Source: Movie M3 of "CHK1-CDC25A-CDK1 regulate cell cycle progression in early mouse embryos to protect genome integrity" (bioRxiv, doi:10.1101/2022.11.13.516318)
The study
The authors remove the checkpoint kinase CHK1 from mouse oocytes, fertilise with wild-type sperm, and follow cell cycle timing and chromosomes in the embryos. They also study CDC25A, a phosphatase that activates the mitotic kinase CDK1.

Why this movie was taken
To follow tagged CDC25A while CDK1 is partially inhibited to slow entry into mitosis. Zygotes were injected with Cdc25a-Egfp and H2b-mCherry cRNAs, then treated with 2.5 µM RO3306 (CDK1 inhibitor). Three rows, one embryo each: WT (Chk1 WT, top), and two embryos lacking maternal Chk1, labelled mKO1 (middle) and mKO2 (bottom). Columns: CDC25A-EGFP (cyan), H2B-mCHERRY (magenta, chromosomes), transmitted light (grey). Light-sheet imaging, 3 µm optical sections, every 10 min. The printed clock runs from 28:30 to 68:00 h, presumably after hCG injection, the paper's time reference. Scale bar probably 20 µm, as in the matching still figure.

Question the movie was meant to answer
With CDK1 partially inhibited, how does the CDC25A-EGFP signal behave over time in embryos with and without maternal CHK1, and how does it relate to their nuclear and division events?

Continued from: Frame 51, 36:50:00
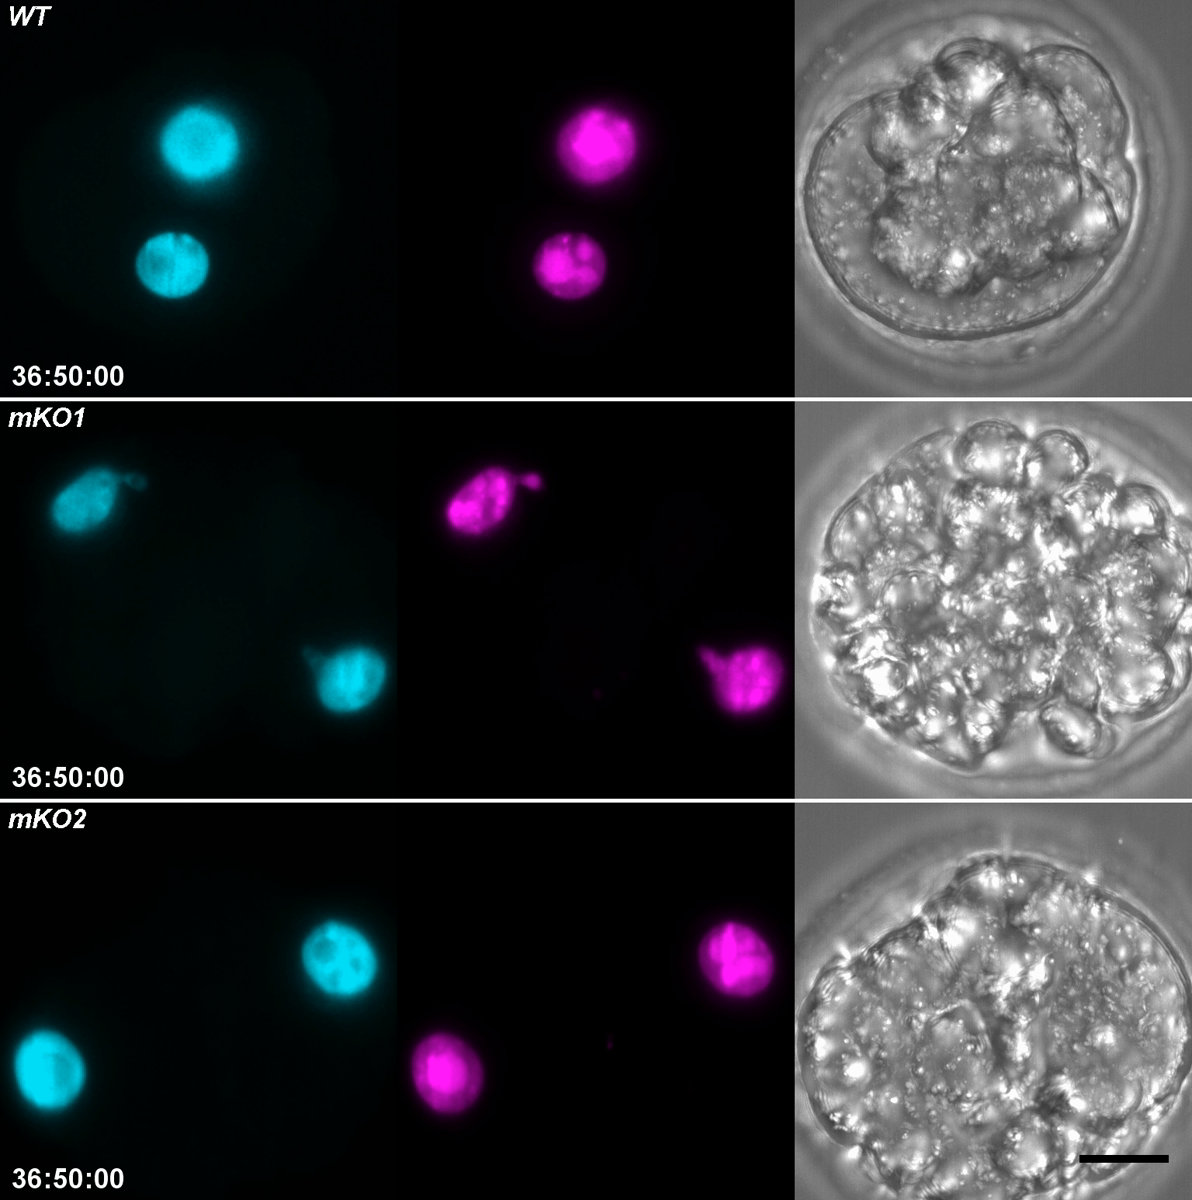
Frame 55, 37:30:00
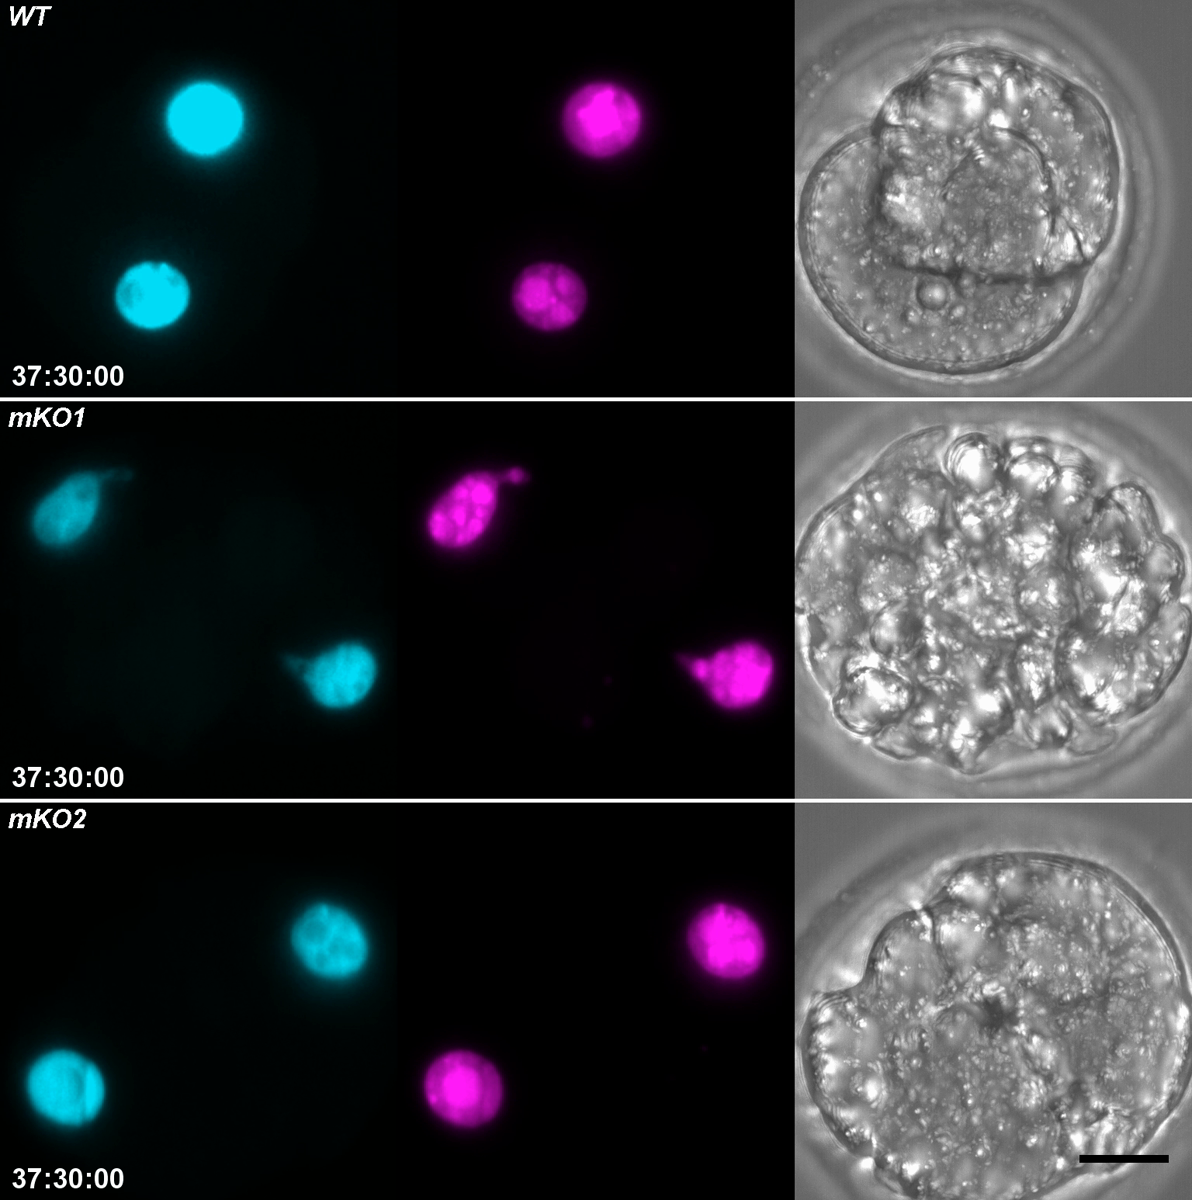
The WT has completed cleavage: its daughter nuclei move from about 28 to 41 µm apart, its blebs smooth away and a sharp boundary now separates two rounded cells. Furrow regression can be set aside. Relaxing cortical tension after cytokinesis probably explains the smoothing; mKO2 smooths partly, while mKO1 stays heavily blebbed.

CDC25A now moves in opposite directions. Both WT nuclei keep accumulating it, one to the display ceiling and the other close to it, while the mKO2 nuclei dim, one by about 14% and the other only slightly. The mKO2 nuclei widen from about 17 to 18 µm over the same time, roughly a sixth more volume, so dilution with supply slowing could account for the fall without net destruction; some loss through APC/C-Cdh1 is not excluded. H2B cannot act as a reference here, because its brightness jumps between time points in both sisters together. mKO2's nuclei are also older, so WT might level off later.

mKO1 gains little CDC25A, and its nuclear extensions persist. H2B forms more distinct round bodies in its beaded nucleus, so nucleolus precursor bodies probably keep assembling despite the weak CDC25A accumulation.

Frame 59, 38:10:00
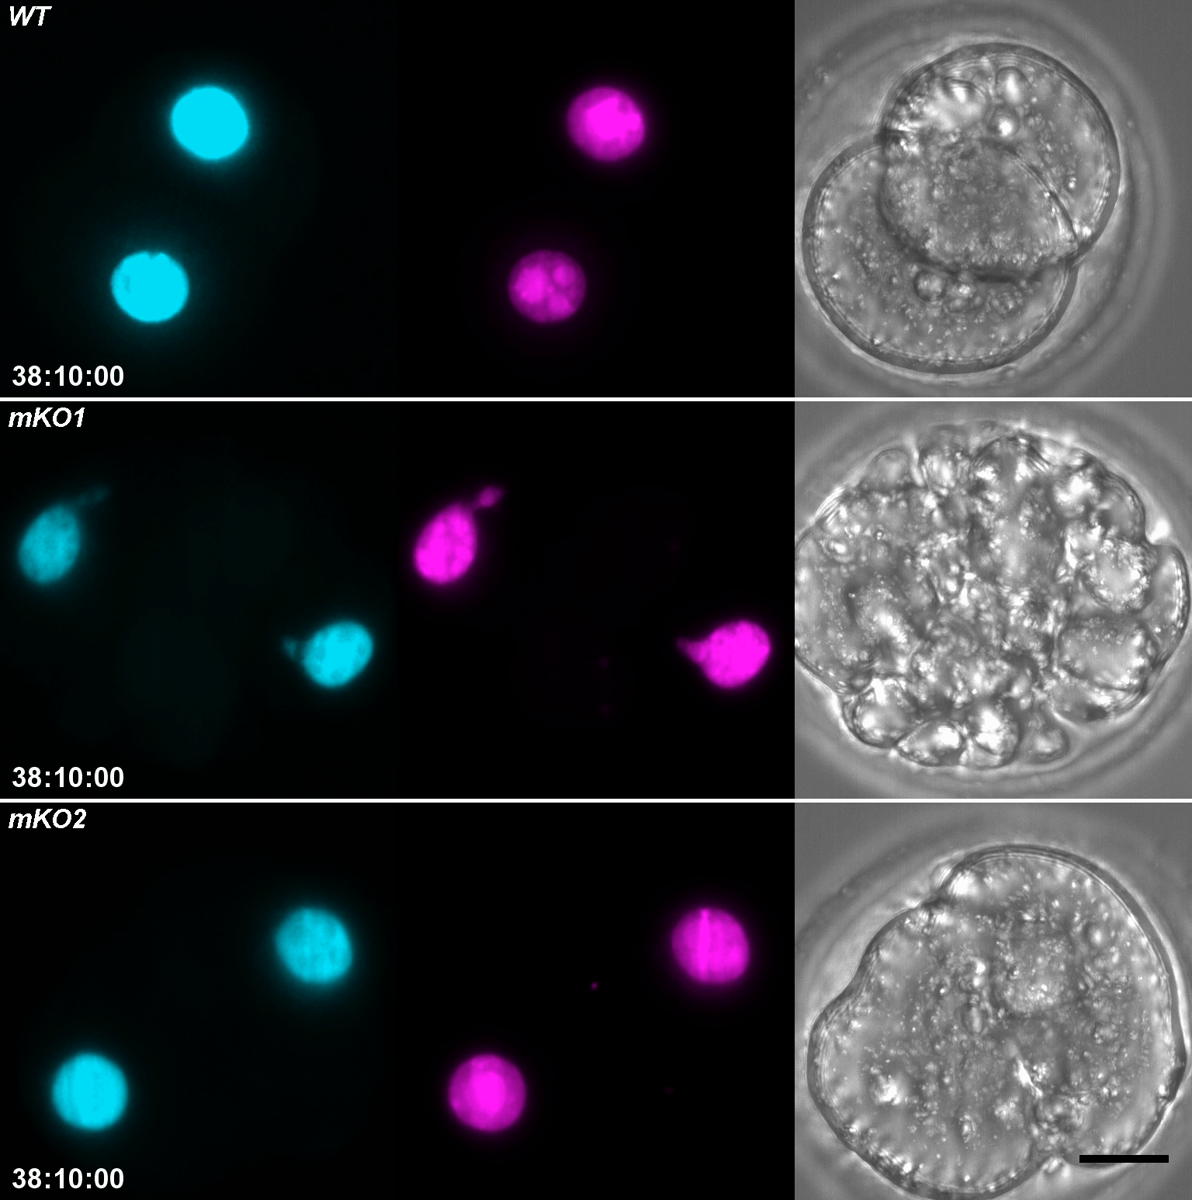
All three embryos are now in two-cell interphase with nuclear import still running, and the contrast between WT gain and mKO2 loss has softened. The second WT nucleus joins its sister at the display ceiling by 38:10, so any further CDC25A rise in WT would be hidden.

In mKO2 the decline does not continue. Both nuclei regain some CDC25A after 37:40, by about 7%, although they are no smaller, so supply or retention has overtaken the dilution I proposed; a change in depth may have contributed. The straight stripes across its nuclei are probably light-sheet effects rather than chromatin structure.

mKO1 also gains modestly in both nuclei. Its beaded nucleus remains the dimmest, yet its bead stays attached.

The mKO2 cortex has now smoothed almost completely, with notches at opposite edges between the daughters, while mKO1 still blebs heavily. Prolonged blebbing is therefore not a consistent result of losing maternal CHK1; mKO1's faulty division or poorer health may underlie it.

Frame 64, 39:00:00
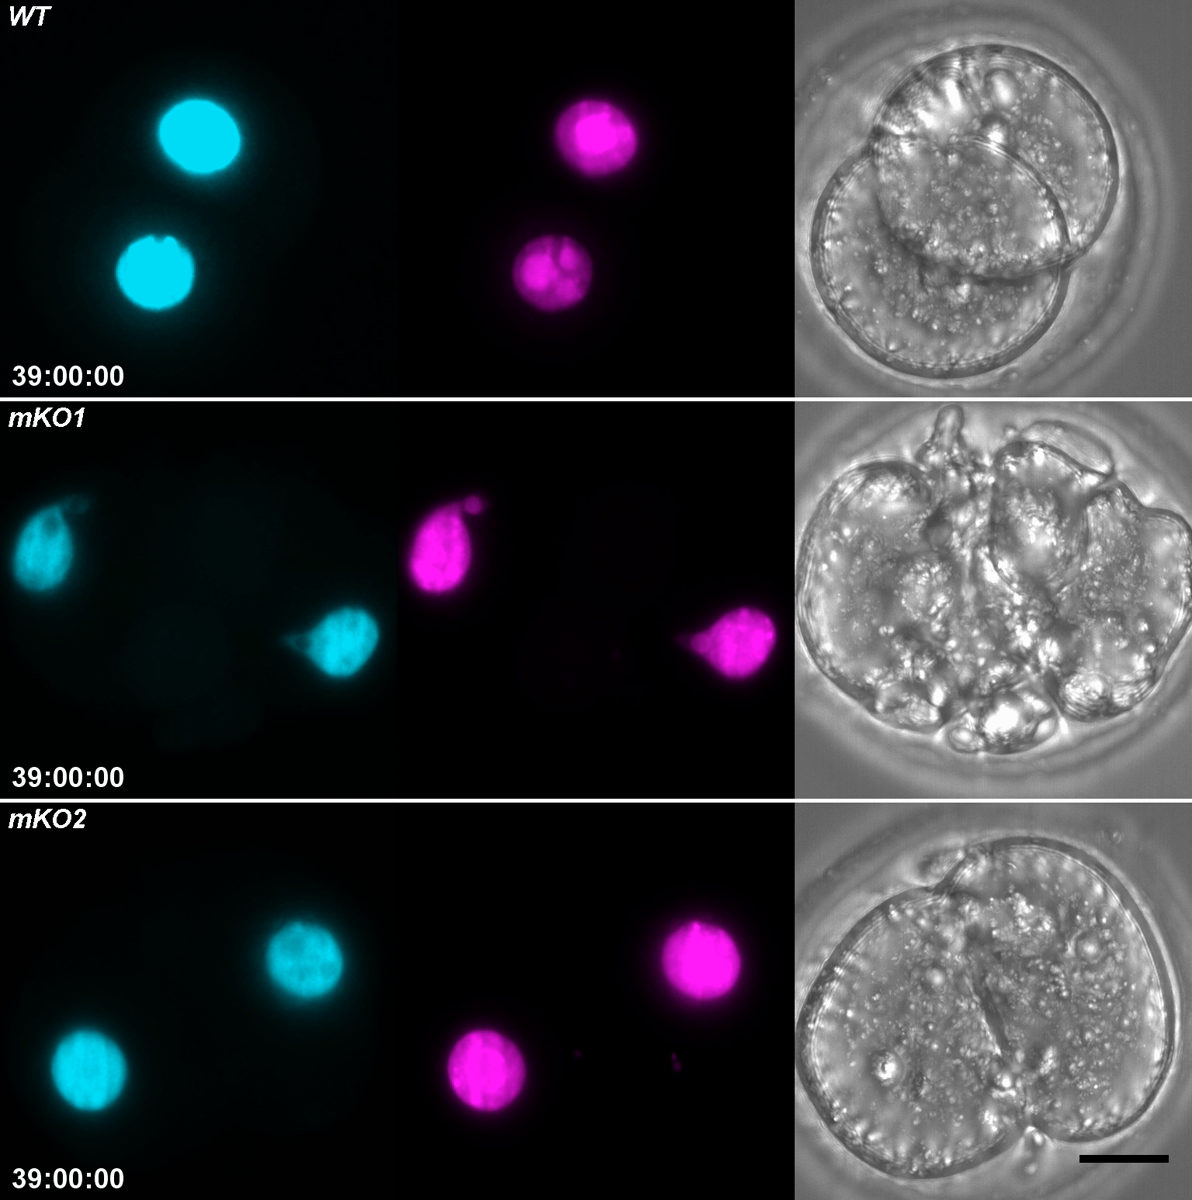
Cytokinesis is now settling in the two mKO embryos. In mKO2 the notches deepen and a boundary between the daughters becomes visible from about 38:40. In mKO1 many surface blebs flatten or merge from 38:30 onward, leaving two broad lobes with a central cleft and fragments at its ends. Its blebbing was therefore prolonged rather than permanent, probably as cortical tension relaxed; some fragments may have pinched off.

CDC25A again weakens slightly in both mKO2 nuclei, by about 4% in one and 8% in the other. The nucleus that loses more also widens more, from about 18.7 to 19.8 µm, so dilution by swelling is enough to explain the change and net destruction need not be invoked. Rounder CDC25A-poor areas there probably mark growing nucleolus precursor bodies.

Both WT nuclei remain at the display ceiling, so comparison of rates is impossible. In mKO1, CDC25A changes little, and the beak and bead persist. No nucleus shows condensation or envelope breakdown.

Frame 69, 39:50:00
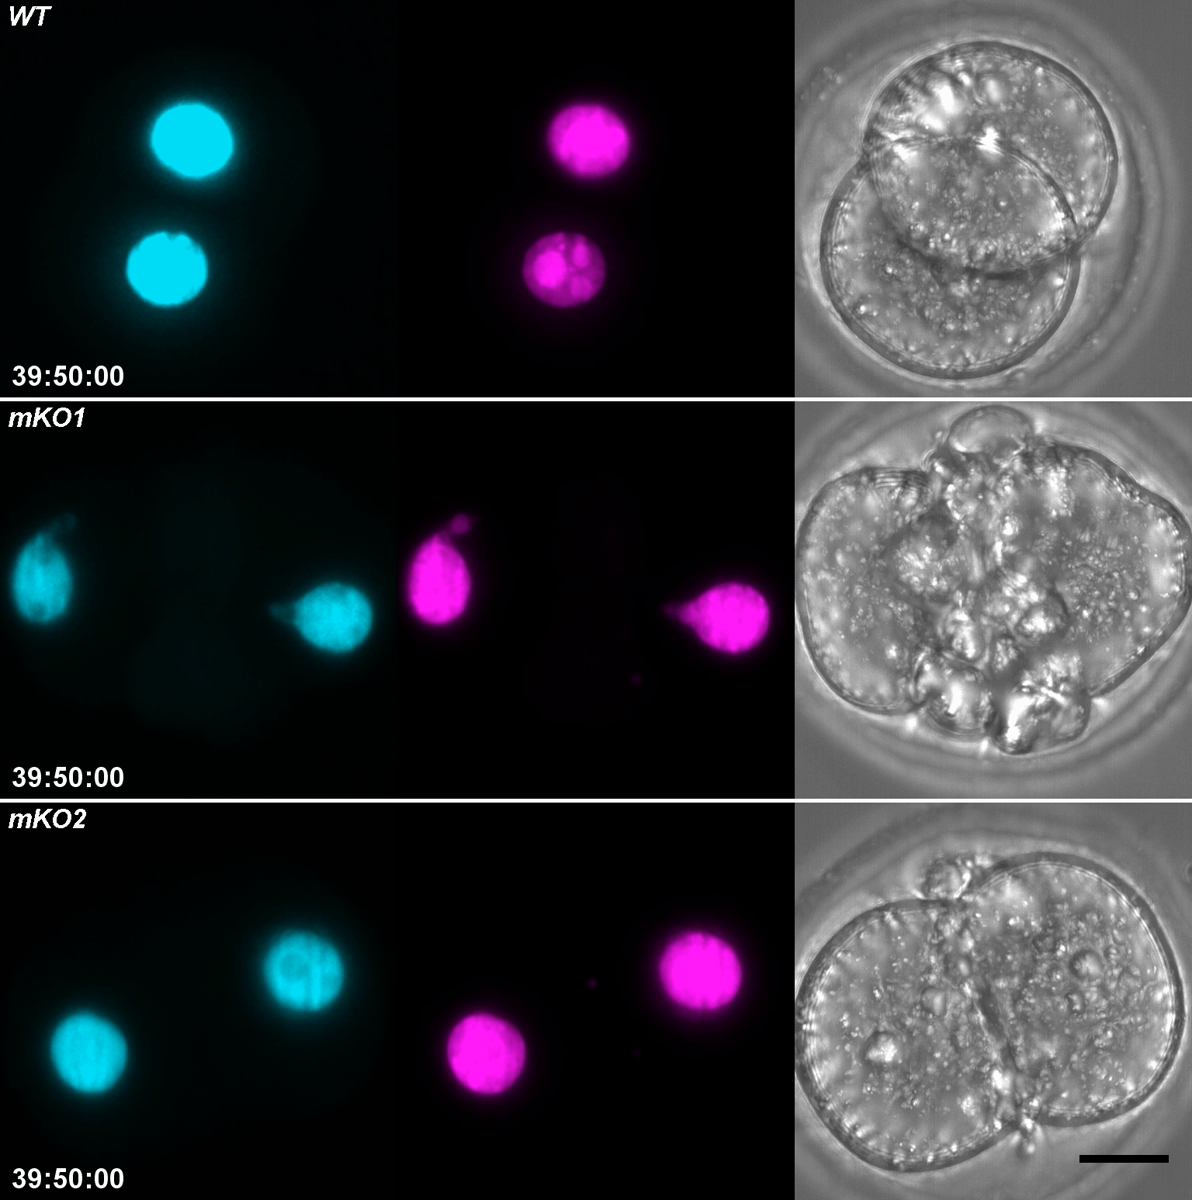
All three embryos stay in two-cell interphase, and their nuclei go on maturing without any chromosome condensation or envelope breakdown. In one WT nucleus the H2B-rich material resolves into several separate round bodies. In the dimmer mKO2 nucleus, CDC25A now surrounds a clear round gap. Both fit growing nucleolus precursor bodies, which probably exclude CDC25A and take up surplus tagged histone.

CDC25A is close to steady where it can be read. One mKO2 nucleus holds its level, and its sister dims only slightly. The WT nuclei are still at the display ceiling 4 h after import resumed. In another movie of this study, of an embryo lacking maternal CDC25A and not labelled as CDK1-inhibited, tagged CDC25A peaked about an hour after nuclear reassembly and was nearly gone some 3-4 h later. Partial CDK1 inhibition may therefore prolong CDC25A here, though a larger cRNA dose could do the same.

In mKO1, the beaked nucleus rounds up, leaving a narrower beak, so the main body can relax while the stretched extension persists. The sister's bead also stays attached. mKO1's outer lobes are smoother, but blebs or cell fragments still crowd its cleft, so complete cytokinesis remains unproven.

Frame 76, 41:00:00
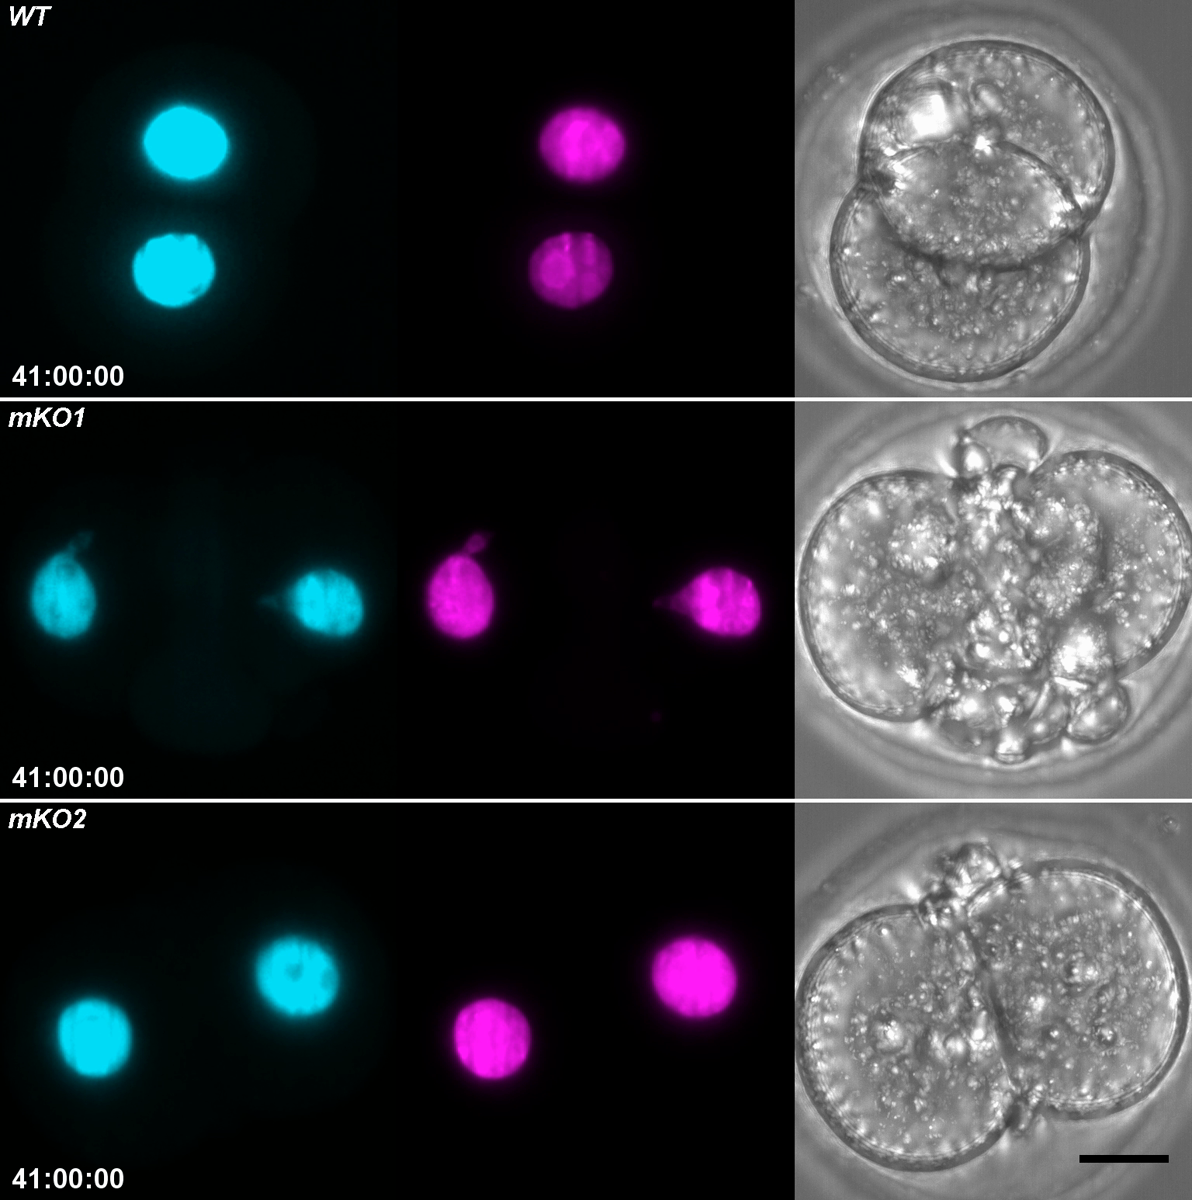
The mKO2 nuclei are gaining CDC25A again. Both brighten mainly between 40:10 and 40:30, then stay near the display ceiling, while the CDC25A-poor gap in one nucleus shrinks. Their size hardly changes, so dilution has ended and supply or nuclear retention probably exceeds loss, although the abrupt step leaves room for a change in nuclear depth or orientation. mKO1's two nuclei also gain modestly. CDC25A can thus still accumulate in mid two-cell interphase without maternal CHK1; WT saturation hides whether the same happens with it.

H2B says little about histone turnover here. It dips in both WT nuclei at 40:40 and partly recovers by 41:00, and both mKO1 nuclei dip together, at times when CDC25A does not. Such shared jumps fit a measurement or display change better than histone leaving the chromatin. Within the lower WT nucleus the round bodies do become less distinct, which could reflect changing nucleolus precursor bodies or their orientation. Nothing here reports S phase.

mKO1's two main lobes round further, yet its beak, bead and crowded cleft remain. No nucleus shows mitotic entry.

